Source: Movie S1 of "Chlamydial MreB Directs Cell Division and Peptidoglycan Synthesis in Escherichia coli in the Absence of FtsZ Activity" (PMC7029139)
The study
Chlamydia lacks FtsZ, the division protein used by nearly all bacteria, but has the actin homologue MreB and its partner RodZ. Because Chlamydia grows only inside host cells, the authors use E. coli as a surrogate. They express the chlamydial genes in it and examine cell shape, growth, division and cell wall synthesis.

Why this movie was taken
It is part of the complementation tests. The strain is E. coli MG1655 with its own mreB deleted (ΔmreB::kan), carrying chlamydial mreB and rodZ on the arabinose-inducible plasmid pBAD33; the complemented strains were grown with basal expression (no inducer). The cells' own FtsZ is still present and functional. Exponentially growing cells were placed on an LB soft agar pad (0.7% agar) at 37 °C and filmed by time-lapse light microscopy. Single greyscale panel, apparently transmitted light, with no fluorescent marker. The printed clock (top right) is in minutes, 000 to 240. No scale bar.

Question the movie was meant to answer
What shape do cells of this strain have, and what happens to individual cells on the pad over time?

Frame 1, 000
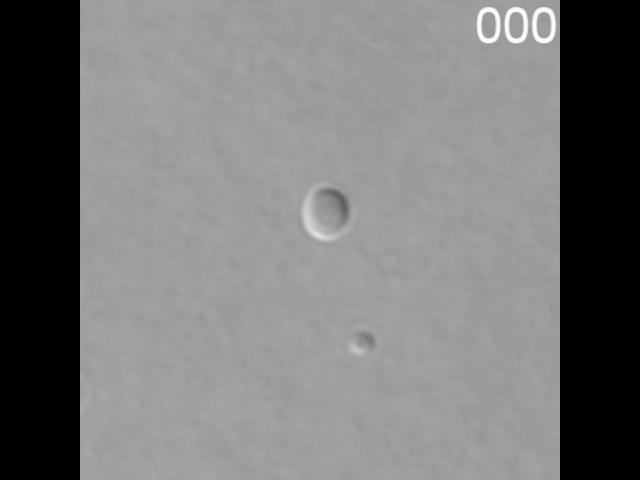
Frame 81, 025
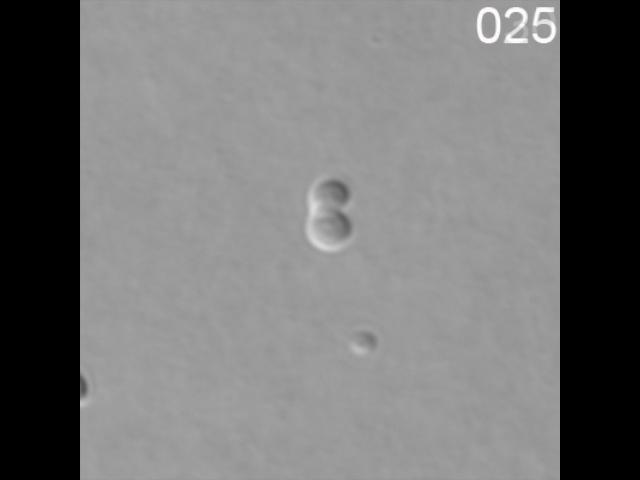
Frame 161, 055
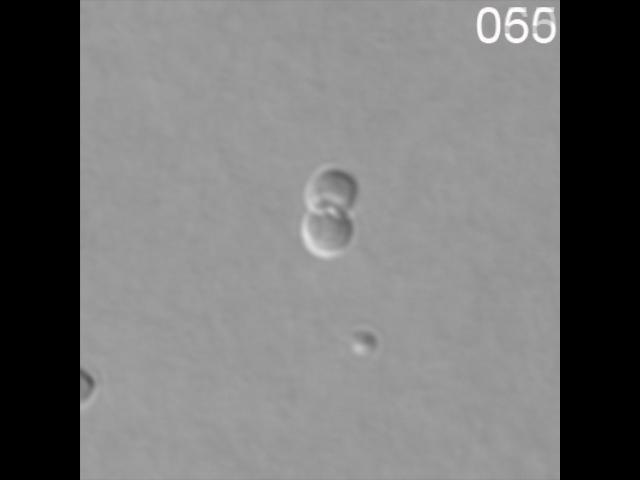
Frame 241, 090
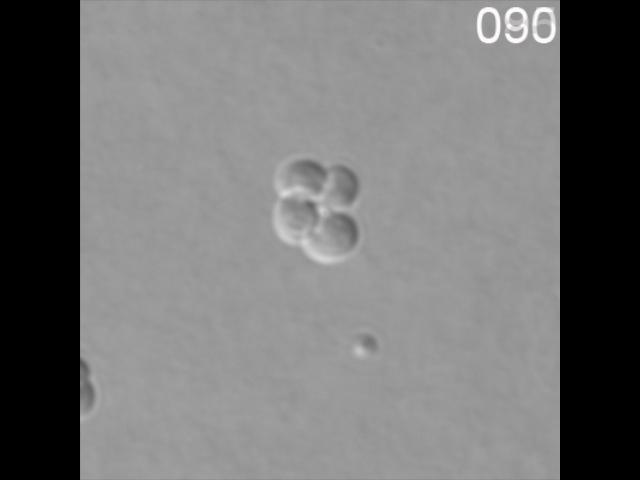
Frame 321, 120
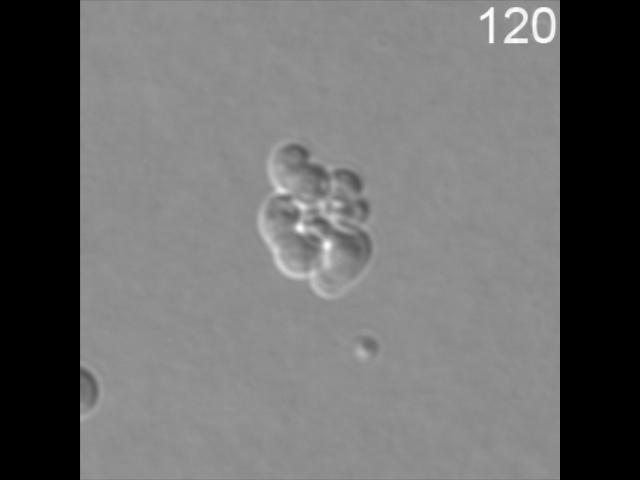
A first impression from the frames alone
An isolated round cell furrows from one flank first, and the opposite flank follows many minutes later. Seen: a notch forms on one side by about 5-10 min and deepens, while the opposite outline stays smooth or nearly straight until about 20 min. Two unequal lobes are clear by 25 min. Crowding cannot explain this, because the cell has no touching neighbours. Established: FtsZ arcs are reported in other spheroidal E. coli [PMC4429545], so an incomplete ring is the leading explanation. Inference: chlamydial MreB-RodZ could also recruit wall synthesis to one patch of membrane, a mode of special interest because Chlamydia divides in a polarised way. The movie cannot tell these apart. Directional transmitted-light shading and cell tilt may exaggerate the asymmetry.

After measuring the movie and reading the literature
Round bacterium starts dividing from one side first
One isolated round E. coli cell carrying chlamydial MreB and RodZ began to pinch on one side about 15 minutes before the other, a one-sided notch that the source paper itself reports and shows in this same cell.

What could not be tested comes first. The movie has no label for FtsZ, MreB or cell wall, no depth series and no control movie, so the cause is not testable. The timing claim rests on 1 of 1 isolated founder.

Seen: that founder furrows from one side. There is one picture per 5 min, cross-faded, so about eight independent points cover the event. Both flanks are flat at 0 and 5 min. The right flank is indented 1.5 px at 10 min, 4.7 at 15, 8.6 at 20 and 12.5 at 25; the left is 0.1, 0.2, 0.5 and 1.5, and reaches 4.1 at 30 min. Six threshold pairs keep this order and the lag of about 15 min, although late depths vary with threshold. The first reader's '5 min' is too early. An earlier whole-cell mask gave a false right notch at time 0 and was dropped.

Shading alone is a poor explanation: the outline moves, the left notches later by the same measure, and notches in stills open in several directions. But the founder's notch is on the shadowed side, so some exaggeration is possible, and a tilted ring is not excluded. Two later cells look one-sided first, yet touch neighbours. Many doublets in the stills are notched on both flanks; they may be late stages or symmetric divisions, so I do not extend the claim to the strain.

Inferred: an incomplete FtsZ arc is the best guess, about 60%. The paper reports FtsZ foci at one side of dividing cells in both strains, and arcs in round E. coli are described. Against it, one isolated MreB-RodZ cell after 4 h of SulA still has one deep notch, so FtsZ is not shown to be required. A chlamydial MreB-RodZ patch is therefore possible, but one-notched cells also occur in MreB-only panels. The link to polarised division in Chlamydia is resemblance only.

Novelty: none of substance. The Results state that 'each spherical cell developed a one-sided notch by 5 to 10 min', and Fig 2 shows this very cell. The paper gives no cell count and no lag of the opposite flank; a lag from one cell is a small addition. Score low.

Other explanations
1. Chlamydial MreB-RodZ starts wall synthesis on one side, alone or with FtsZ (about 20%). For: compact MreB-GFP at the division site with RodZ (Fig 5D); the one-notched SulA cell (1 cell). Against: one-notched isolated cells also occur in MreB-only panels (Fig 5C, S1B, Fig 3B), where MreB-GFP is scattered, and the authors report similar division with MreB alone; HADA (1-h label) shows no clear single patch. 2. Tilted closed ring seen in projection or uneven contact with agar (about 12%): not testable without z-stacks. 3. DIC shading invents it (under 5%): the founder's notch is on the shadowed side, so exaggeration is possible, but the outline is displaced at all six thresholds, the left notches later by the same measure, and notches in stills open down, up and up-right. 4. Crowding: excluded for the founder, which has no neighbour before it splits. Remaining few per cent: other causes.

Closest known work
Nearest: PMC7029139 (opened), the same cell and same one-sided notch; left as new is only the measured lag of about 15 min in one cell. PMC4429545 (opened): review saying round E. coli mutants pinch, then place a perpendicular Z ring or arc, citing Pas 2001 and Begg and Donachie 1998 (neither opened); no chlamydial genes and no flank timing in the passages read. PMC4978491 (passages opened): Chlamydia divides by polarised, budding-like expansion, which is a different geometry. PMC9499288, PMC11975371, PMC6946637: search abstracts only, not opened.

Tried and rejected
Tests that could not be run: FtsZ, MreB or wall label at the first notch; z-stacks; randomly oriented isolated founders; empty-vector delta-mreB or rodA spheres (no such movie). Rejected measures: whole-cell mask and DIC line integration, the first for a spur at the DIC null, the second for streaks and a lost lobe at 30 min. Edge founder cut off. Daughters as orientation control: touch neighbours. Stills cannot score order, because double-notched doublets may be late stages or symmetric divisions. Searches 14, 15, 22, 23, 26, 29 gave no other time-lapse of one-sided furrowing in round E. coli; older non-open papers were not reachable.

